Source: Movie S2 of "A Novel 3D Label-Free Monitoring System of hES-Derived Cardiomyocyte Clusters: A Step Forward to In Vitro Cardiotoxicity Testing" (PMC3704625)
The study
The authors differentiate human embryonic stem cells (line SA002) into three-dimensional clusters of cardiomyocytes and place single clusters in a microcavity array, a silicon-based chip made for recording field potentials and impedance. They test whether the chip can be used to follow clusters over time and to measure drug effects.

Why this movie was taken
It is part of the basic description of the chip. One cluster sits in one cavity. Cavities on the chip are square, 200–400 µm wide, with a gold electrode on each of the four walls, a suction hole in the bottom and a silicon nitride passivation layer; the size of this cavity is not stated. The cluster is held against the electrodes by gravity. No drug treatment and no fluorescent marker is mentioned for this movie, so the colours should not be read as reporters. Single view, no scale bar or clock; frame interval and duration are not given.

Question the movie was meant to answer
How does a cluster behave while it sits in the microcavity: does it move or change shape, and does its position relative to the cavity change?

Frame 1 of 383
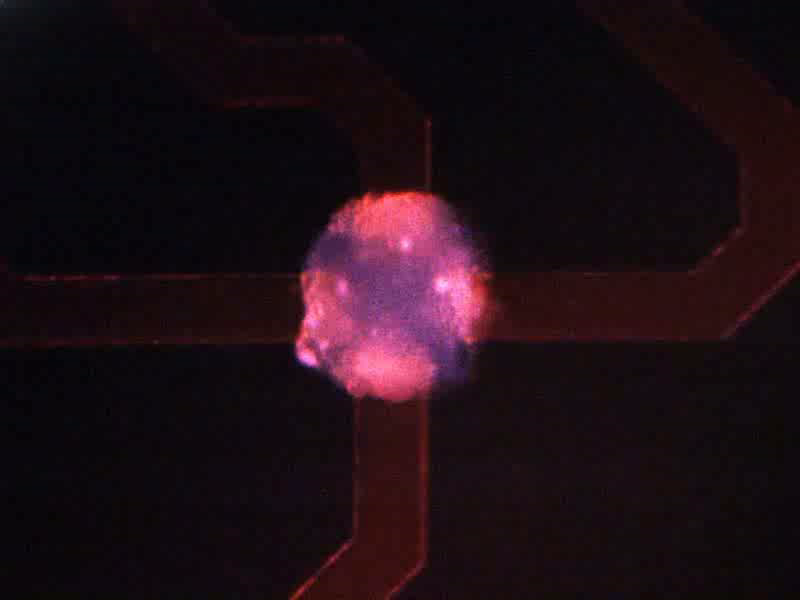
The living part of this system is a single cluster of cardiomyocytes derived from human embryonic stem cells, a small piece of heart-like tissue that probably also contains some non-muscle cells. In such clusters, pacemaker-like cells typically depolarise spontaneously and gap junctions pass the excitation from cell to cell. Calcium entry through L-type channels, amplified by release from internal stores, then lets myosin pull on actin so that the whole cluster twitches. The same ionic currents create the field potential that the wall electrodes can record, while impedance depends on how closely the tissue sits against the gold. The movie therefore tests whether the cluster's own beating deforms it or shifts it within the cavity.

At this moment the cluster is a compact, rounded, cohesive body seated where the four electrode leads converge, as expected if cell–cell adhesion holds it together and gravity keeps it in place. A small lobe bulges from its margin beside one lead, perhaps a loosely attached group of cells. Its brightest regions face the four leads, so they probably reflect light returned by the gold rather than different cell types. One still cannot show whether the cluster is contracted or relaxed, or whether it beats at all.

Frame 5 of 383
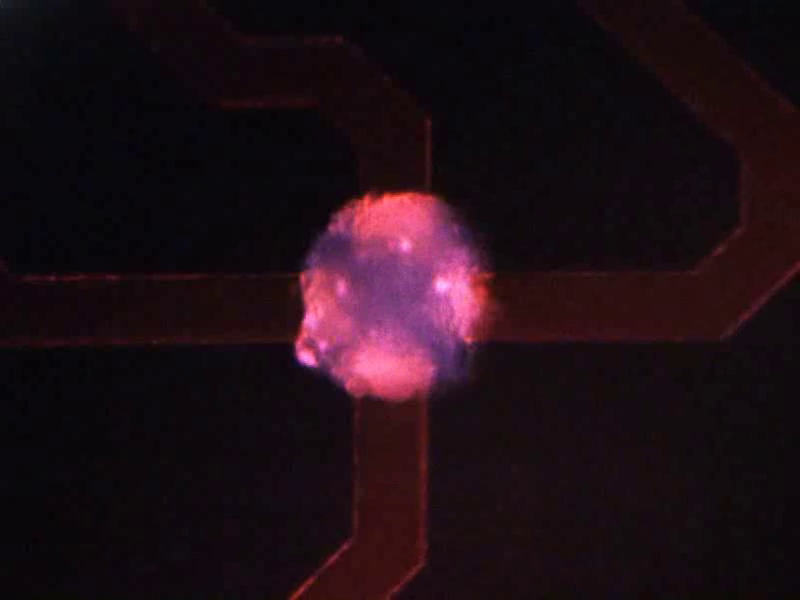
The cluster makes no contraction stroke in these five frames, but its surface is still settling. At frames 1 and 2 the spot near the left lead sits slightly toward the centre and the spot near the upper lead slightly toward the margin, each by about 0.5% of the cluster's diameter. Both ease into a steady position by frame 4, while the leads stay still. The shift is small but several times the later resting variation, so it could be the tail of a recoil from a twitch that ended as the recording began, with calcium already cleared and the tissue springing back.

From frame 4 the cluster is quiet, which fits the relaxed interval between beats, when few myosin heads would be pulling on actin and pacemaker-like cells drift back toward threshold. One settling movement does not prove beating; a slow mechanical adjustment could look the same, and the frame interval is unknown. The margin and the lobe keep their places to within a fraction of a percent of the diameter, so the cluster is not sliding or rolling, and any later displacement can be measured against this position.

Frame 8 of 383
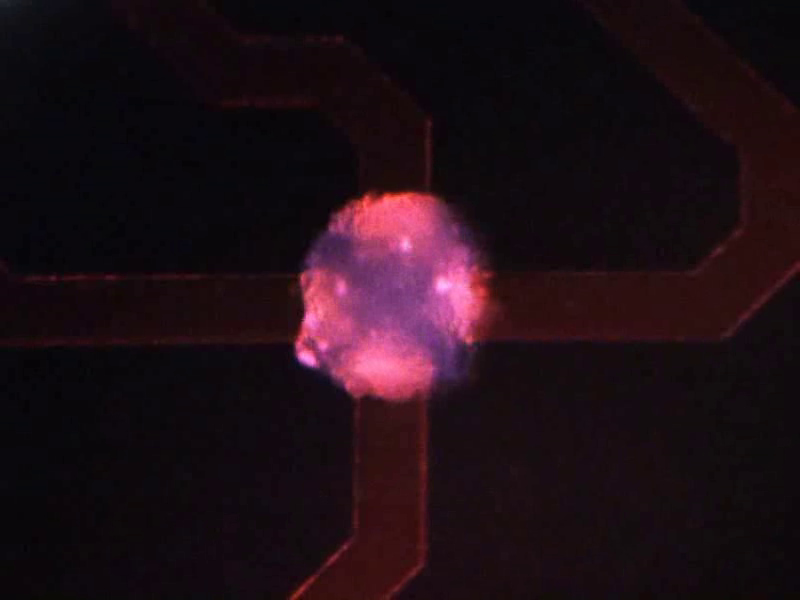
The cluster remains mechanically quiet through frame 8. Its outline, the small marginal lobe and the bright surface spots hold their places relative to one another and to the four leads, with no inward pull of the margin and no shift of the whole body. The slight softening of texture around the lobe is no larger than the variation between neighbouring frames, so it is not evidence of contraction.

Since the surface settled at about frame 4, the quiet stretch is about five frames long. If the cluster is beating, it is probably still between twitches, but without a known frame interval the longer wait does not favour that over a silent cluster or a twitch too weak to see from above. Electrical activity without visible shortening is also possible, since excitation and contraction can be uncoupled and the image reports only movement.

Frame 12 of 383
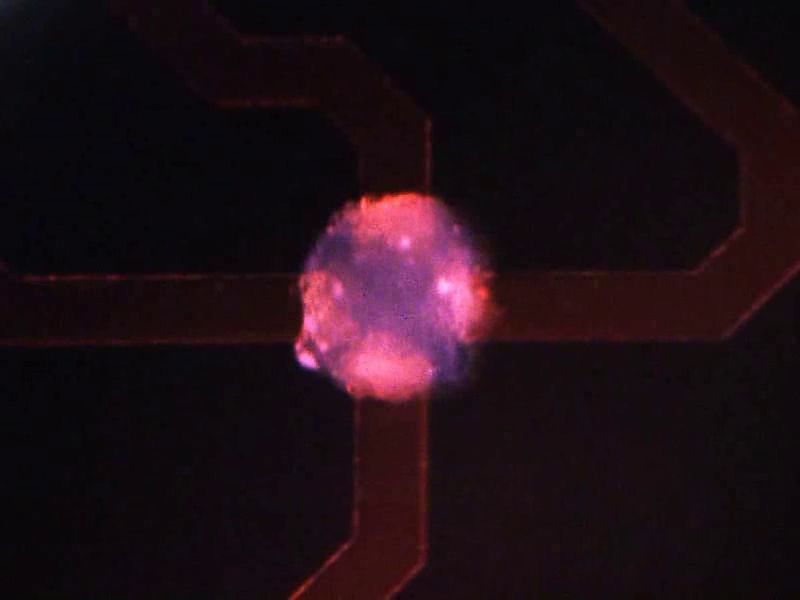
The cluster now contracts, as far as its surface can show. Within about two frames, at frames 9 and 10, the spots near the left, right and upper leads all move away from the centre, and they hold that position through frame 12. The left and right spots end about 5% farther apart. The rim beside the upper lead is drawn inward by a little under 1% of the diameter, and the left flank and the attached lobe slide about 1% toward the lower lead. The leads stay still and different regions move in different directions, so the tissue is changing shape rather than drifting or being carried through the cavity.

So fast and coordinated a start suggests the active stroke of a twitch: calcium has probably risen and myosin is shortening the tissue. Spots spreading over the centre while the upper rim is pulled in would fit muscle shortening around or below the visible surface, so that the exposed cap is stretched or pushed up. A small change in height could add to the apparent spread. The displacement is many times the resting variation, but one stroke is not yet a rhythm, and a return to the resting shape would be needed to call it a contraction cycle.

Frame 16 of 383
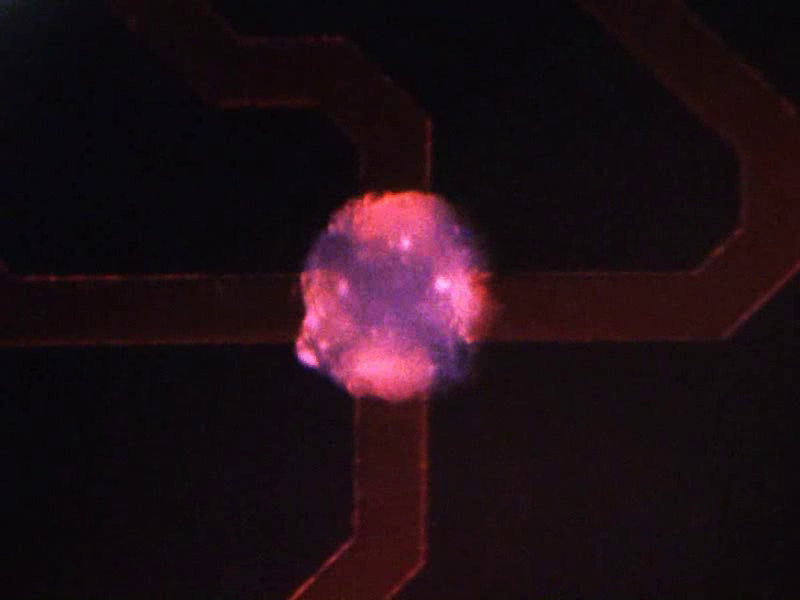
The cluster is now relaxing, which makes a complete contraction cycle likely. Its regions do not let go together. The right spot and the rim beside the upper lead return first, by frames 13 to 14; the left spot follows by about frame 15, and the lobe and left flank by about frame 16. The upper spot is still displaced toward the margin at frame 16. The outward stroke took about two frames and this return takes about four, so fast activation followed by slower release is the simplest reading, with calcium being pumped back into stores or out of the cells as myosin lets go of actin.

The left spot passes its resting place and ends slightly closer to the centre, and the upper rim slightly farther out, so the tissue probably rebounds elastically before it settles. The uneven order could mean that some regions stay active longer, or that strain is handed passively from one part to another while the walls restrain some sides; surface motion alone cannot separate these. One cycle does not prove a rhythm; a repeat would. The leads remain still and most of the margin is close to its starting place, so the cluster has not slid in its seat.

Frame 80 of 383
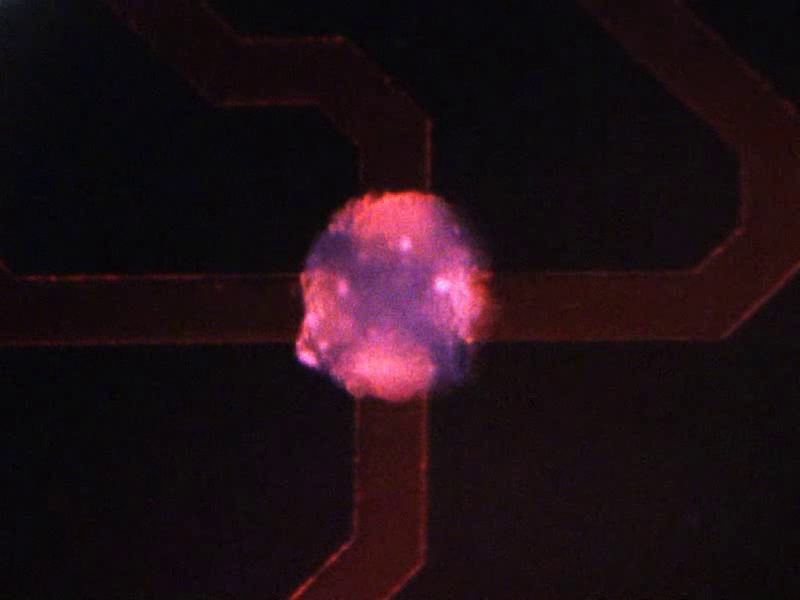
The cluster beats repeatedly, probably because spontaneous electrical excitation is being turned into cyclic shortening. After the first cycle it contracts four more times, starting near frames 25, 40, 56 and 71, so one beat takes 15 to 16 frames. Each time the left, right and upper spots spread from the centre within about two frames, with the left and right spots about 5% farther apart. The upper rim is pulled inward and the lobe slides toward the lower lead. The spots stay out for two or three frames and the tissue then releases over several more, briefly overshoots and rests.

The quick spread is the active stroke and the slower return is probably recoil as calcium leaves the cytosol. The order of release repeats too: upper rim and right spot first, then left spot, then lobe, and the upper spot last, which suggests a stable pattern of muscle or restraint within this cluster.

At frame 80 the cluster is finishing its recoil, with the left spot still slightly inside its resting place. Between beats the spots, lobe and margin come back to their earlier places relative to the leads. The beating therefore deforms the cluster reversibly without dislodging it, probably because cell–cell adhesion and gravity preserve its seating. Electrode contact at depth is not visible.

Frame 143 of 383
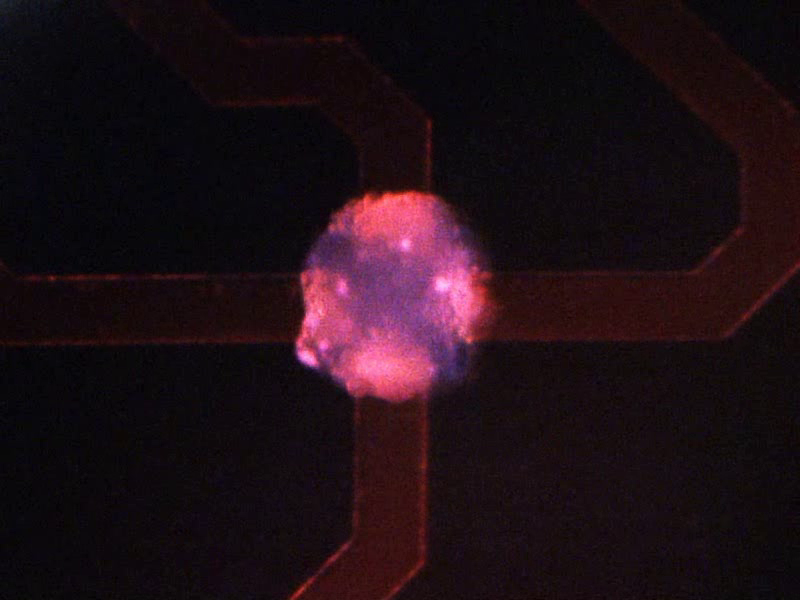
The cluster is still beating, with no visible change in its resting state or in the pattern of its twitch. Four more contractions start near frames 87, 103, 119 and 134, again 15 to 16 frames apart, and each moves the left and right spots about 5% farther apart. This steadiness suggests that pacemaking and calcium cycling continue unchanged.

The spot near the upper lead takes part in every beat, moving about 1.3% of the diameter toward the margin, nearly as far as the left spot, and it is again the last to return. Contraction therefore strains most of the exposed surface, and the regions differ more in direction and in timing of release than in whether they move. Unequal muscle distribution or restraint by the cavity walls could both produce this.

The latest release cannot be timed, because the recording repeats images between frames 138 and 143. By frame 143 the surface shows the late recoil seen at frame 80, with the left spot slightly inside its resting place. Before each beat the spots, margin and lobe are back where they started relative to the leads, so the intervening beats have left no accumulated displacement, although contact with the gold at depth remains unseen.

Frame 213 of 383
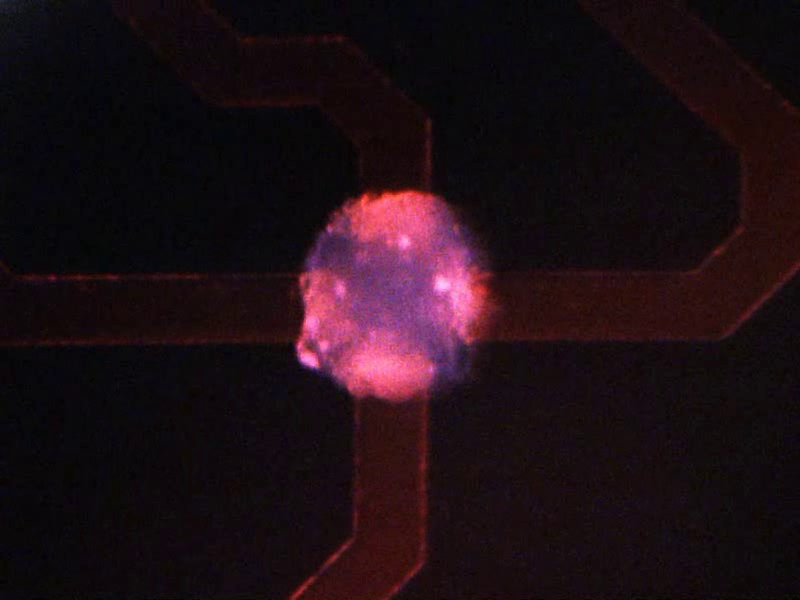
The cluster keeps beating, and frame 213 catches it relaxing from a twitch. The rim beside the upper lead and the right spot have already sprung back past their resting places, while the upper spot, the left flank and the lobe are still displaced. That mixture is the same order of release seen in earlier beats, so the offset from frame 143 reflects beat phase, not a lasting change.

Four contractions before this one start near frames 148, 163, 180 and 194, spaced 14 to 17 frames apart, each with the left and right spots parting by about 5%. The start of the present beat is hidden, because the recording holds one resting picture from frame 208 to 211 and then shows a cluster already well into its twitch at frame 212. Its peak therefore looks smaller only because it was not sampled.

Similar spacing and size suggest that pacemaking and calcium cycling have remained steady. The upper spot again moves clearly toward the margin, so contraction strains a wide part of the surface. At rest, the margin and lobe hold their places relative to the leads, and many twitches have not visibly moved the cluster from its seat.

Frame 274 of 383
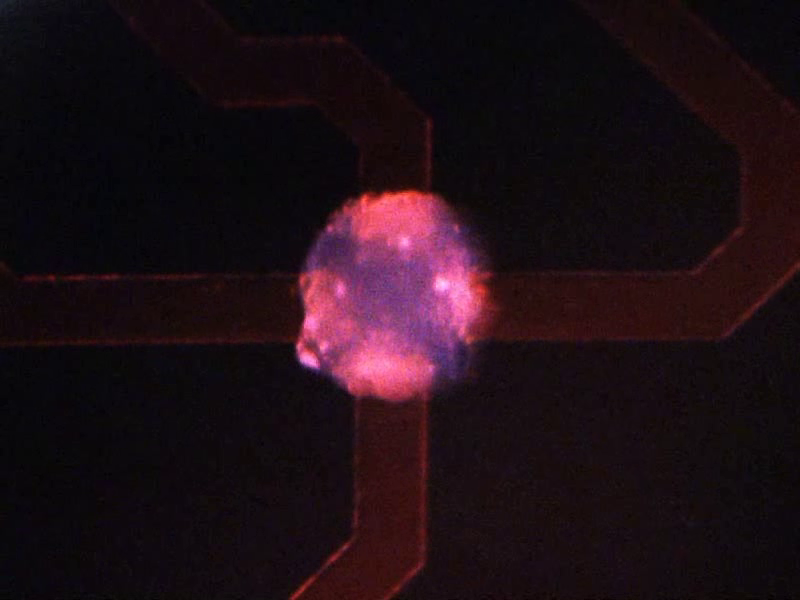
The cluster is still beating in the same way, so excitation, calcium cycling and relaxation have probably stayed steady. Four contractions start near frames 224, 240, 255 and 270, 15 to 16 frames apart, and the first three again part the left and right spots by about 5%. The last looks smaller only because one early picture is held from frame 270 to 272, so its peak was not sampled.

At frame 274 the cluster is past its peak and relaxing. The right spot and the rim beside the upper lead have already returned, the left spot is on its way back, and the upper spot, the left flank and the lobe are still displaced. This is almost exactly the phase seen at frame 213, as four regular beats would give.

The upper spot is near its outermost position now, more than 1% of the diameter from rest, which confirms that contraction strains a wide part of the exposed surface and that this region lets go last. Between beats the margin and lobe return to the same places relative to the leads. Contraction therefore deforms the cluster without visibly moving it from its seat, but its contact with the electrodes at depth remains unseen.

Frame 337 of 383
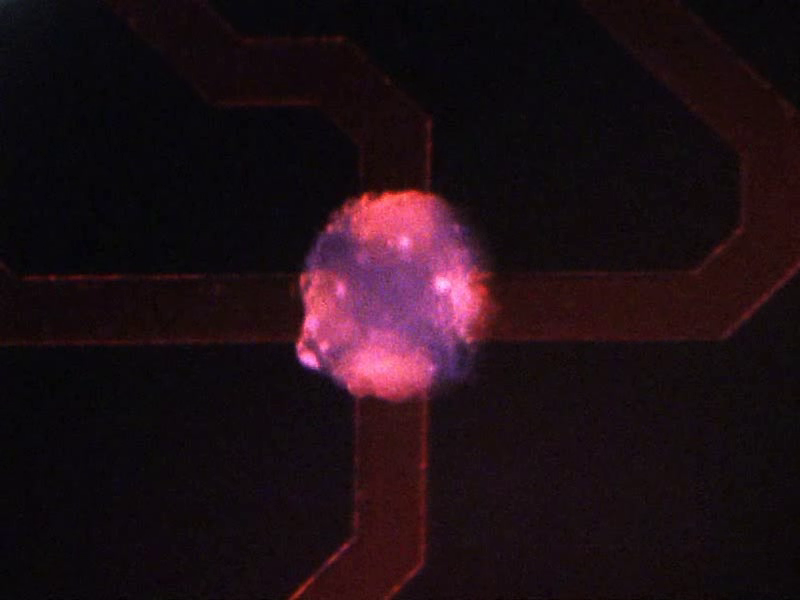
The cluster still beats around the same resting shape, so pacemaking, calcium cycling and elastic recoil have probably persisted without a marked change. Contractions start near frames 284, 301, 315 and 330, 14 to 17 frames apart, and the first three part the left and right spots by about 5%, as before. The twitch has not weakened.

The latest beat seems smaller and longer only because the recording repeats itself: one picture early in the stroke is held over frames 330 to 332, and one picture of relaxation over frames 334 to 337. That held picture shows the right spot and the rim beside the upper lead already back, the left spot most of the way back, and the upper spot, left flank and lobe still displaced. The cluster is therefore partway through relaxation, in the usual order, and the apparent pause says nothing about how fast calcium is cleared.

Before this beat the margin, the lobe and the upper spot had all returned to their earlier resting places relative to the leads. The cluster has therefore neither shifted nor rounded up, and repeated contraction has not worked it loose from its seat.

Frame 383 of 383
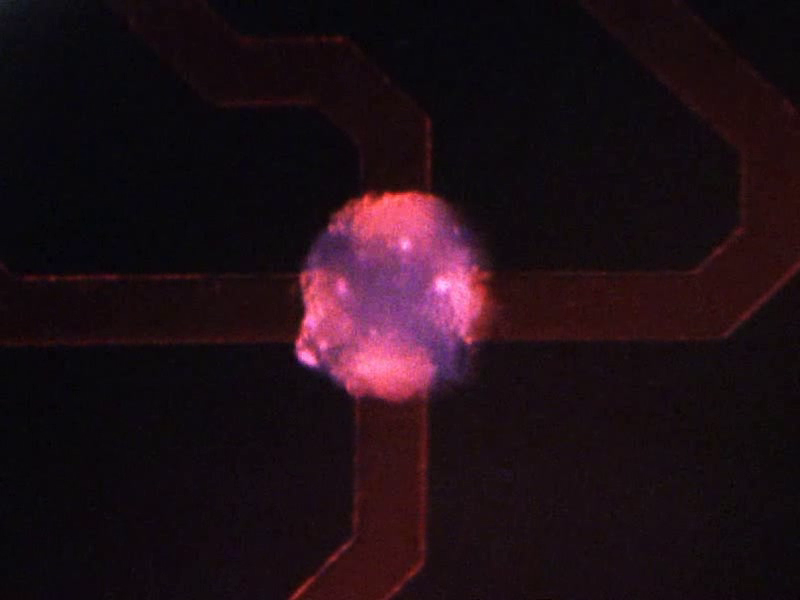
The cluster completes three more contractions, starting near frames 344, 359 and 375, and is almost back in its relaxed phase at the end, with calcium probably cleared and few myosin heads pulling. The left and right spots part by between 4 and 5% in each, close to earlier beats, so the twitch shows no clear weakening. In the last one the surface rests from about frame 370 to 374, spreads by frame 377 and returns by about frame 380. It overshoots slightly until frame 382 and is nearly settled at frame 383. This release takes about as long as in earlier well-sampled beats, and the upper spot is again the last to come back.

The 15- to 16-frame spacing supports steady pacemaking through to the end.

Between beats the margin, the lobe and the spots still match their early positions relative to the leads, to within about 0.2% of the cluster's diameter. The cluster therefore deforms slightly and reversibly with each beat, without visible rolling, sliding or lasting change of shape. That stable seating favours repeated recording from the same tissue, although contact with the gold at depth was never visible.

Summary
This cluster of human cardiomyocytes beats spontaneously in its seat. Pacemaker-like cells probably excite it, gap junctions spread the excitation, and calcium-driven myosin shortening deforms the tissue; none of these steps is imaged directly. The recording opens with what is probably the tail of a recoil. The first contraction starts at frame 9, and 25 follow one another through frame 383, on average one every 15.3 frames. In each, surface spots near the left, right and upper leads move away from the centre within about two frames, and the left and right ones end about 5% farther apart. At the same time the rim beside the upper lead is drawn inward, and the left flank and attached lobe slide about 1% of the diameter toward the lower lead. The regions then let go in a fixed order, overshoot slightly and rest about ten frames after the start. Well-sampled beats keep nearly the same size to the end. The recording repeats images, with longer holds near frames 138–143, 208–211, 267–272 and 330–338, so the beats caught there look smaller or longer without being so. Without a frame interval, no rate in beats per minute can be given.

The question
The cluster beats and changes shape slightly and reversibly, but its position in the cavity does not visibly change. Frame 12 (spots apart, upper rim drawn in) compared with frame 6 (at rest) shows the deformation. The resting places of the spots, margin and lobe before the last beats match those before the first to within about 0.2% of the diameter, so the beats produced no lasting sliding, rolling or rounding up. The movie answers clearly for movement seen from above over this recording. It answers only partly for seating. Vertical movement and contact with the gold are hidden. In the paper's positioning movie another cluster is wider than its cavity and hangs over the rim; if this chip has similar proportions, the visible margin here probably also lies above the walls.

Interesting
1. The regions start together to within about a frame but relax in a repeating order: the right spot and upper rim about three frames after the start, the left spot about four, the lobe and left flank about five, and the upper spot about seven. The order is sure at this sampling; its cause is not. Some regions may stay active longer, or may be passively dragged by their neighbours or the walls. Fast calcium or voltage imaging, with and without blebbistatin, would separate these.

2. The spots over the centre spread while the upper rim is drawn inward, and the outline's area changes by less than 1%. Muscle shortening around or below the surface could stretch or raise the exposed cap, although a change in height could mimic part of the spread. The movement is sure, the mechanism is a guess. Filming the cluster from the side, and then staining for troponin, would test it.

3. Relaxation overshoots: the left spot passes inside its resting place by about 0.7% of the diameter, and the upper rim outside its own, before both settle. This is seen in beat after beat. It may be elastic rebound, or late activity or strain in a neighbouring region. Timed video with simultaneous field potentials and impedance would show whether the overshoot also changes the contact with the electrodes.

